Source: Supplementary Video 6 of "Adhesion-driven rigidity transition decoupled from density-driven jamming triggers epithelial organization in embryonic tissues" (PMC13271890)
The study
The authors ask how cell density, cell-cell connectivity and adhesion strength each relate to the mechanics and organization of the early zebrafish blastoderm, using live imaging, optogenetics, osmotic treatments and explants.

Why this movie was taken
It shows a wild-type explant (labelled 'wt explant'), a blastoderm cut from a high-stage embryo and cultured alone, for comparison with whole embryos. Magenta is α-catenin-citrine, marking cell membranes; green is dextran-647, injected to label the interstitial fluid between cells. All panels are 3D projections of light-sheet stacks. Left: time-lapse, one stack every 15 min, clock from 0 to 120 min, stages corresponding to about 30%–60% epiboly. Middle: rotating view of the start time point (0 min). Right: rotating view of the end time point (120 min). In the middle and right panels, changes between frames come from rotating the view, not from time passing. Scale bars 100 µm.

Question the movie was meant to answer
How are the cells and the interstitial fluid arranged in the explant, and does this arrangement change over time?

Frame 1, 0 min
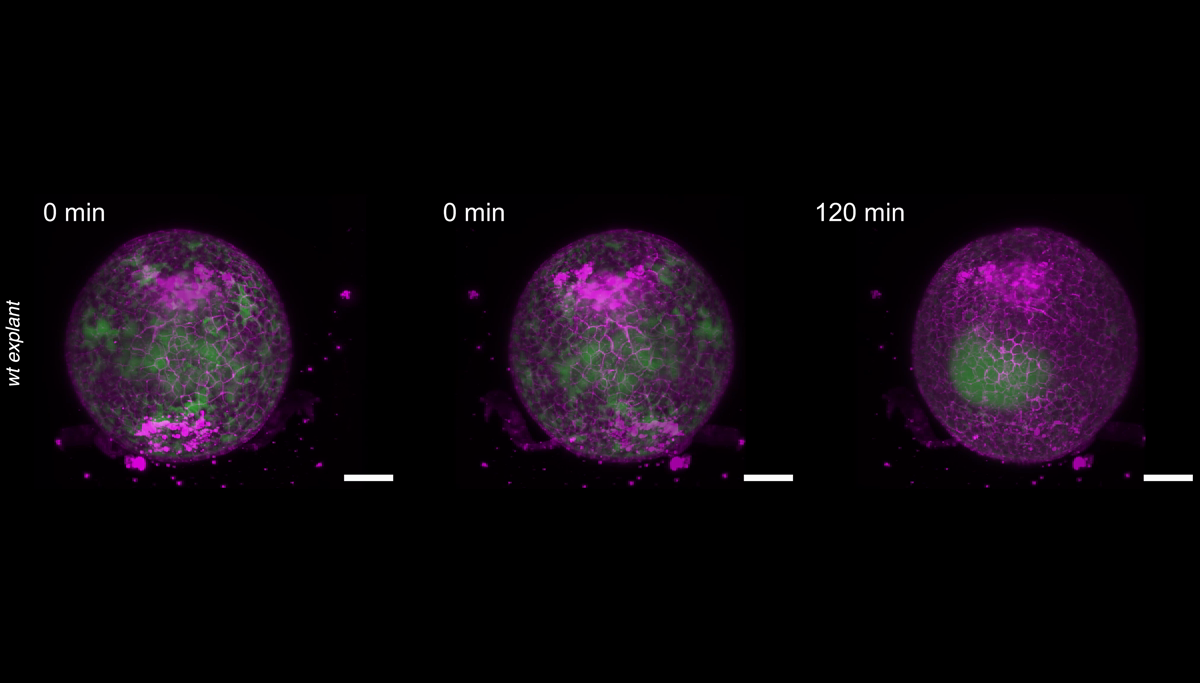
The zebrafish blastoderm explant is a ball of embryonic cells cut away from the yolk, probably with deep cells packed inside a thin epithelial envelope, the enveloping layer (EVL). In intact embryos, cadherin–catenin contacts hold the loosely packed deep cells together, fluid fills the gaps between them, and EVL tight junctions keep that fluid in. α-Catenin-citrine outlines the cell borders, and injected dextran marks the fluid. Without yolk, the explant tests how cells and fluid arrange themselves when no yolk cell or spreading margin shapes the tissue.

At 0 min, about 30% epiboly, the explant has already rounded into a nearly smooth sphere about 0.5 mm across, consistent with surface tension and a mostly resealed cut. Polygonal cells with continuous α-catenin borders, likely EVL, cover its surface; finer profiles are probably deep cells. Fluid is dispersed: dextran forms sharp branching pockets near the surface and a blurred, patchy central enrichment whose depth this view does not give. The upper α-catenin clump sits on the explant, and nearby cell borders converge on it, so it could be the healing cut. The lower cluster grades into loose specks beyond the outline and is probably shed cell debris.

The 120 min view shows a different arrangement: dextran is concentrated in one compact pool and scarce elsewhere. The question for the time-lapse is how scattered fluid becomes that pool.

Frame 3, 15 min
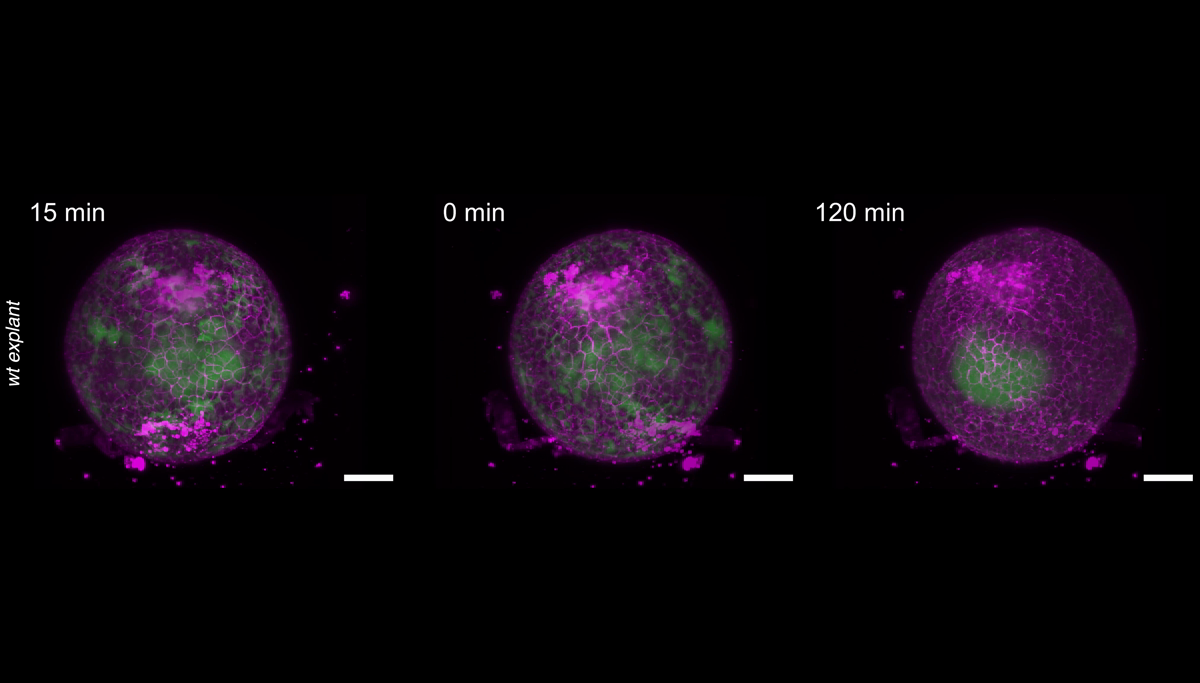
The explant's interstitial fluid has begun to gather. Over these 15 min the patchy central dextran becomes a more coherent region, about 0.2 mm across, brighter relative to the rest of the tissue. The flank pocket loses its thin branches and becomes two rounded lobes of similar total area, while the bright patch on the opposite flank breaks up. Pockets near the upper α-catenin clump and just above the lower debris remain, so the fluid is only partly pooled.

Because dextran travels with the fluid, this suggests fluid is moving through connected gaps between deep cells. Probably the cells adhere and pack more tightly, squeezing fluid out of narrow spaces, while larger pockets grow at the expense of smaller ones; in theory, curvature-driven pressure sends fluid from small lumens to large ones (PMC8445475). Other zebrafish blastoderm explants also collect fluid in an internal lumen (PMC5450835, PMC7190352). Deep cells rearranging around the pockets could contribute too, and a projection cannot separate these.

The explant's outline and size barely change, consistent with redistribution inside an intact envelope rather than bulk swelling or collapse. The middle view differs only because it has rotated.

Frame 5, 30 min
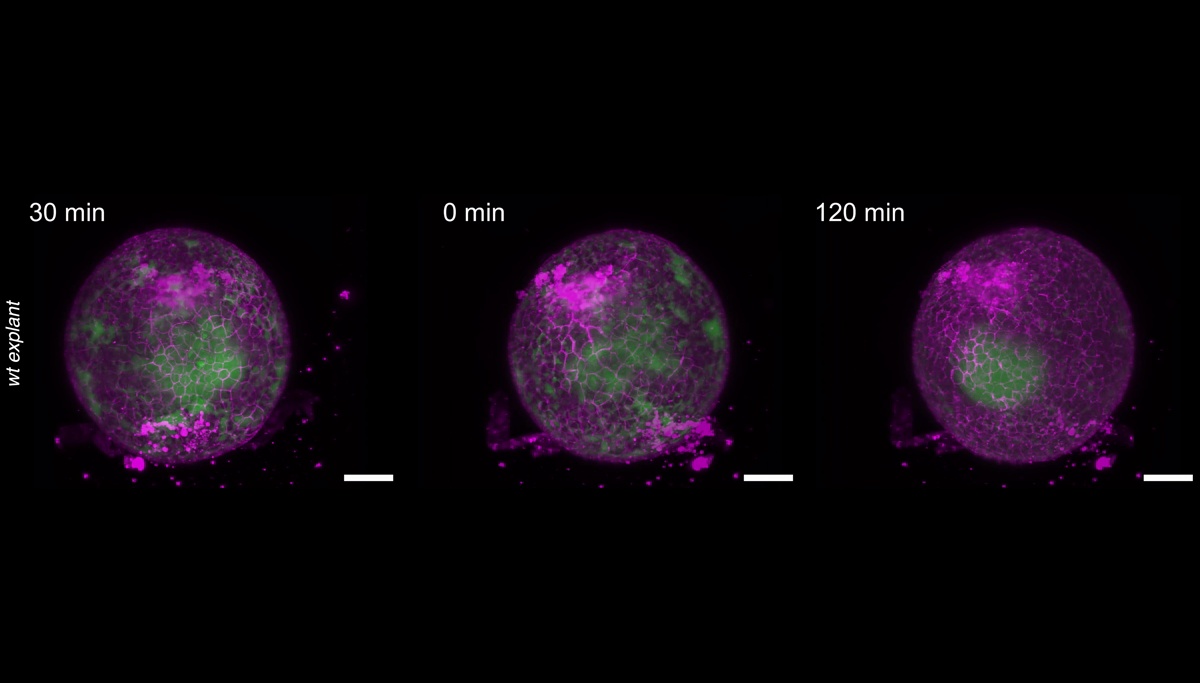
The explant keeps drawing interstitial fluid into one dominant central pool. Its dextran is about a tenth brighter than at 15 min, but its edge is still ragged, and on the side facing the lower debris it meets a sharper, probably more superficial patch. The flank pocket has fragmented, and its brightest part has roughly halved in area, so its rounding at 15 min was not a steady step. Pockets persist near the upper clump and along the opposite flank, so drainage is uneven and incomplete.

This fits fluid leaving small gaps for a larger cavity, probably because a wide pocket offers less resistance to filling than narrow spaces between adherent cells. Local shifts of deep cells could also open or close these routes. The polygonal surface cells keep continuous α-catenin borders, consistent with a closed EVL that retains the fluid, and the explant stays the same size.

The upper α-catenin clump is essentially unchanged, so if it marks the cut, repair there has not visibly advanced in this interval.

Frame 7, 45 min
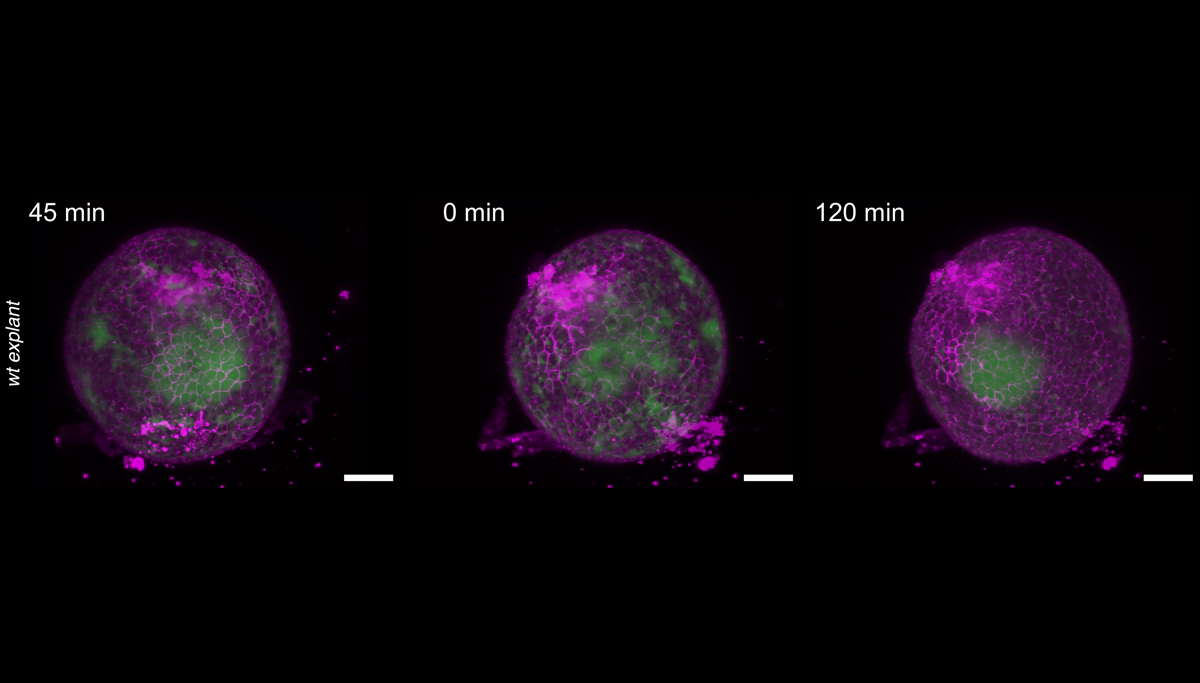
The explant is consolidating its interstitial fluid into a rounder, more evenly filled pool. Its area is almost unchanged since 30 min, but its ragged edge has smoothed, and the patch that joined it toward the lower debris has shrunk. Dextran elsewhere has dropped by about 15%, so the gaps are losing signal while the pool rounds. Small pockets still persist near the upper clump, and the flank pocket has drawn back together into one body, so these spaces are probably poorly connected to the main cavity.

A rounder edge suggests that the deep cells bordering the pool are acting as a cohesive tissue. Adhesion and cortical tension would favour a small cell–fluid boundary, closing narrow fluid-filled clefts while a single cavity remains. Fluid pressure could also round the pool, and the projection cannot distinguish these.

The rotating 120 min view now helps with depth: the surface clump has swung well toward one side while the pool has hardly shifted, which places the pool deep in the cell mass rather than just under the polygonal surface cells that overlie it in projection. The upper clump has loosened, perhaps as damaged material disperses or the surface heals. The explant's size holds, favouring internal redistribution over leakage.

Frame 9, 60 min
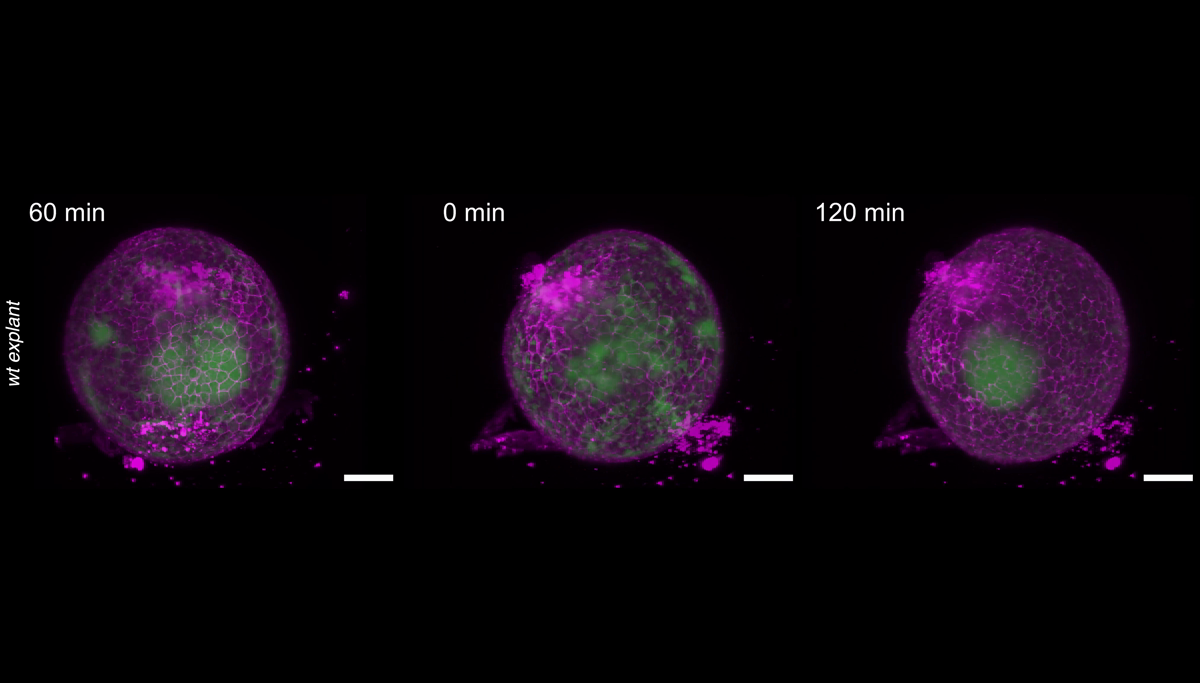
The explant goes on separating cells from fluid, now with little change in the outline of its main pool. The pool's area grows only about 5%, and its brightness barely changes, but dextran in the rest of the tissue falls by about 10%, so the pool's share of the visible signal rises. Narrow gaps therefore still seem to be draining, although a projection cannot separate added depth from more concentrated dextran.

The flank pocket is now a rounder body about 50 µm across, as expected if adhesion and tension shorten its boundary and make it a small second cavity. A rod-shaped streak of dextran runs from near the upper clump toward the pool and could be a draining cleft, although no flow is seen in it. Faint dextran persists along the opposite flank. These spaces may be separated from the main cavity by deep cells that have closed the routes between them.

The explant's size is steady and its surface borders are continuous, so its envelope still appears to retain fluid. The upper α-catenin clump remains loosened.

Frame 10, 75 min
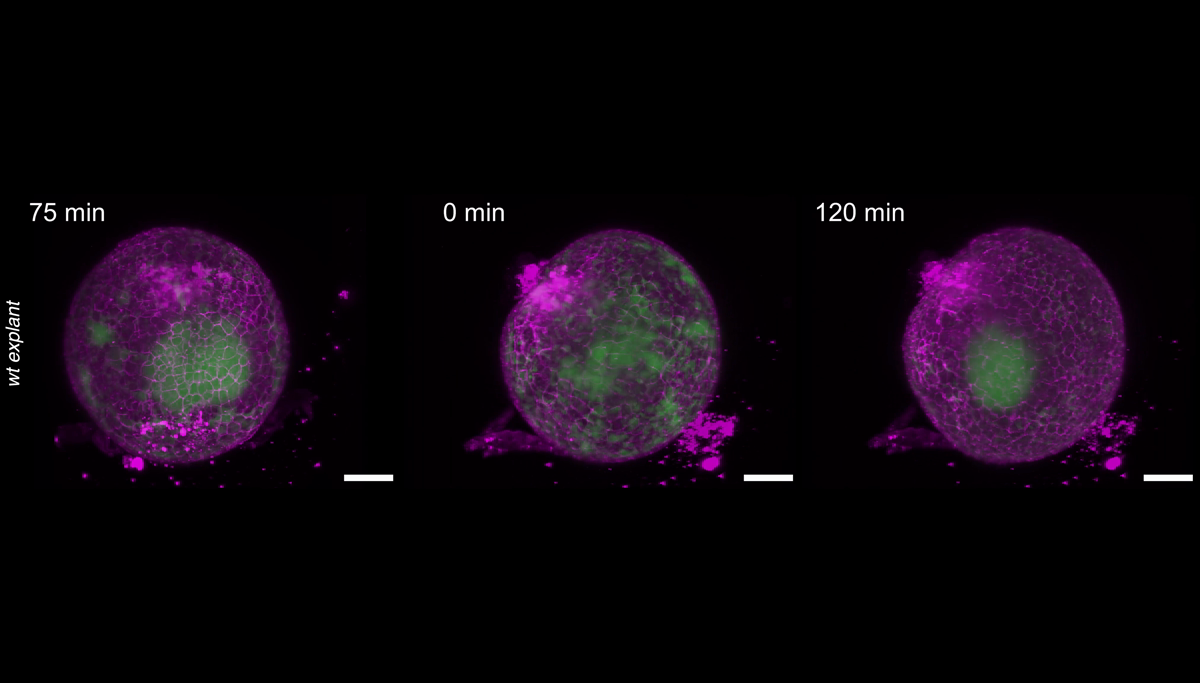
The explant is still slowly enriching its main fluid pool. The pool's area again grows by only a few percent, yet dextran in the surrounding tissue falls by a further tenth or so, and the contrast between pool and tissue keeps rising at about the pace of earlier intervals. Drainage of narrow gaps has therefore not stopped after the first 45 min; it shows more in the emptying tissue than in the pool's outline.

The flank pocket is slightly smaller and remains a single rounded body, with a fainter extension on the side facing the pool. Deep cells shifting around trapped fluid or slow drainage toward the main cavity could each produce this. The streak between the upper clump and the pool persists, so that cleft, if it is a route to the pool, has not emptied.

Surface cells keep continuous α-catenin borders and the explant's size holds, so its envelope still appears to retain fluid.

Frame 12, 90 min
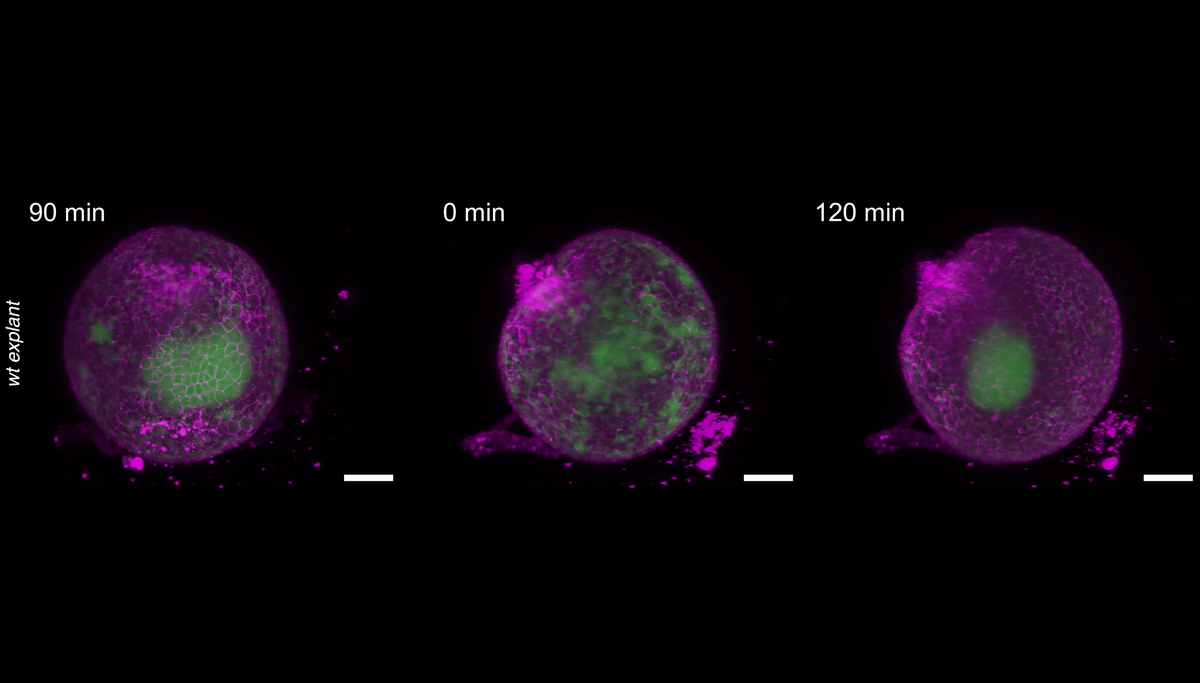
The explant keeps its fluid in one dominant pool and now mainly reshapes it. The pool is about a tenth brighter but covers about a tenth less area: its upper edge has drawn back, leaving it flatter and wider, about 0.22 by 0.16 mm. This suggests that deep cells along that edge are closing in while fluid shifts within the cavity or deepens it. A small change in explant orientation could look similar in a projection.

The flank pocket stays round but has shrunk by about a fifth, and the streak between the upper clump and the pool has largely gone, so two of the remaining separate spaces are losing fluid. A faint patch remains just below the pool, so separation of cells and fluid is still incomplete.

The upper α-catenin clump is more diffuse, continuing its dispersal or repair. Surface-cell borders remain continuous and the explant's size holds, so the envelope still appears to retain its fluid.

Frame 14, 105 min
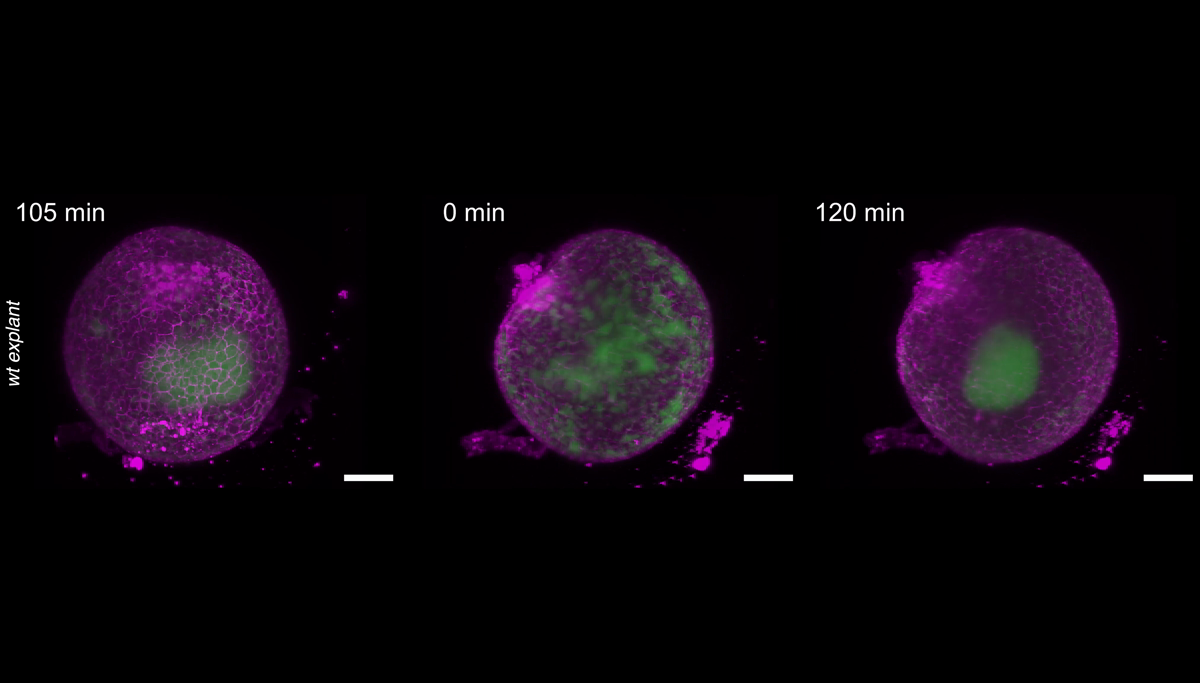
The explant's last separate fluid pockets are fading, leaving one dominant pool. The flank pocket has lost about 40% of both its area and its contrast, much more than the rest of the tissue dims, and the faint patch just below the pool has nearly gone. After rounding into a single body by 60 min, the pocket has shrunk at every step since, which fits a small lumen emptying as a larger one persists, although no route between them is seen and its fluid could also have dispersed into narrow gaps.

The main pool keeps nearly the same area. Its dextran dims by about 16%, but the surrounding tissue dims by about as much, so pool and tissue keep the same contrast. Bleaching, an imaging change or slow dextran loss from the whole explant are more likely than emptying of the pool, and the explant's unchanged size argues against large fluid loss.

α-Catenin is slightly brighter all over the explant, away from the pool as well as in front of it, so this is not evidence for junction strengthening around the cavity. The 120 min view, now rotated, shows the pool smooth-edged and compact from another angle, supporting a single cohesive cavity rather than a chance overlap of pockets.

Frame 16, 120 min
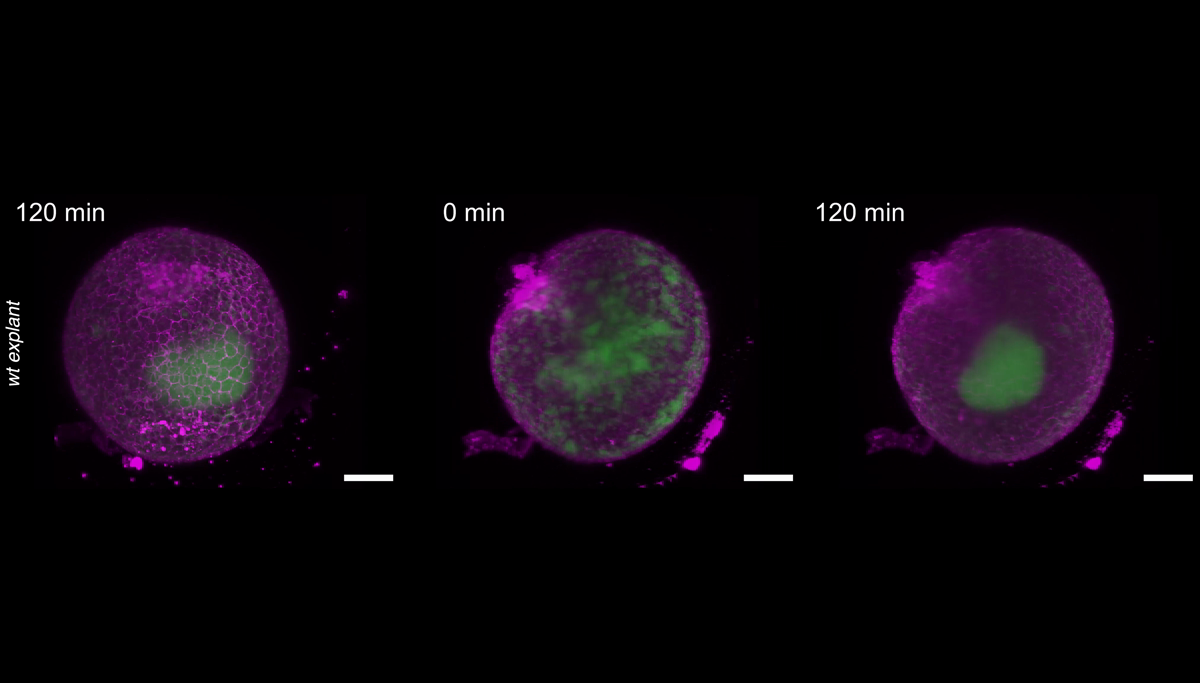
The explant ends with its cells and fluid largely separated: one dextran-filled cavity within a cell mass that keeps only a fine mesh of fluid between cells. Over this last interval the flank pocket shrinks again to a faint remnant about 25 µm across, continuing its decline rather than refilling.

The main pool contracts slightly in projection, by about a tenth, and becomes fuller on one side and drawn back along its upper edge. Deep cells around it are probably still shifting, though a slight turn of the explant could look similar. The surface cells in front of the fuller side keep the same size as at 105 min, so there is no sign that the cavity is stretching them.

The rotated views give the geometry. At 0 min the interior enrichment is already deep but irregular, and fluid threads among the cells out to the surface. At 120 min it is one smooth body, about 0.2 by 0.15 by 0.17 mm, with roughly 0.1 mm or more of cells between it and the surface. It lies away from the upper clump, and the lower debris appears outside the explant. The explant therefore makes an internal lumen without a yolk cell, consistent with deep-cell cohesion closing small gaps, although adhesion was not tested here.

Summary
The explant is a cohesive ball of deep cells about 0.5 mm across, probably enclosed by a sealed enveloping layer (EVL). Fluid moves between its cells but seems largely retained inside. At 0 min, dextran was dispersed in branching gaps and superficial pockets, with a patchy enrichment deep in the interior. By 30 min it had gathered into a dominant central pool, which smoothed by 45 min. The pool's area then changed little, but surrounding tissue kept losing dextran until at least 75 min, so separation outlasted the growth of the outline. From 90 min the pool flattened and shrank slightly in projection. A separate flank pocket rounded into one body by 60 min, then shrank steadily to a faint remnant at 120 min.

The explant's projected area stayed constant within about 2%, which favours internal redistribution over bulk swelling or collapse. Probably, adhesion and cortical tension closed narrow cell–fluid clefts, while the wider cavity resisted filling less. In theory, lumens sharing an intercellular space coarsen this way, small ones emptying into large (PMC8445475). Other zebrafish blastoderm explants also form an internal fluid-filled lumen (PMC5450835, PMC7190352).

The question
In the explant, cells and fluid change from an interspersed arrangement to a largely separated one: a compact cell mass with one off-centre internal lumen. The movie answers this clearly in qualitative terms. The rotating views are the best evidence, with a branching dextran network at 0 min and one smooth body at 120 min, about 0.2 by 0.15 by 0.17 mm and separated from the surface by roughly 0.1 mm or more of cells. In the paper's whole wild-type embryo movie over the same period, no comparable single pool forms.

It answers only partly on mechanism and amount. Adhesion was not tested. Dextran also dims throughout the explant between 90 and 105 min, so brightness is not a measure of fluid volume. Sibling movies support retention by the envelope: a control-morpholino explant still holds its lumen at 200 min, an explant with Lsr knocked down forms none and loses nearly all dextran signal, and one with Marveld2a knocked down makes small pools by 120–140 min that have gone by 200 min. In mammalian epithelia these two proteins seal junctions where three cells meet (PMC12505278).

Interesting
The pool forms off-centre, where interior dextran was already enriched at 0 min, and away from the upper α-catenin clump, which may be the healing cut. In other explants the lumen typically forms opposite the later extension, and Nodal signalling is active near the wound (PMC7190352). Early fluid distribution or tissue polarity may therefore set its position. Confidence is moderate for the position and low for the cause. Injecting fluid at chosen sites or blocking Nodal would test this.

The flank pocket behaves like a second small lumen: branched, then fragmented, then round, then shrinking while the main pool persists. This resembles coarsening. Confidence is moderate for its shrinkage and low for a connection to the main cavity. Photoactivating dextran in the pocket while tracking cells in optical sections would show where the fluid goes.

Polygonal surface cells look prominent in front of the pool only because the projection overlays them; the pool lies deep, and their size does not change at the end. Cavity pressure stretching the EVL is therefore not supported here. Puncturing the cavity and looking for surface recoil would test it directly.

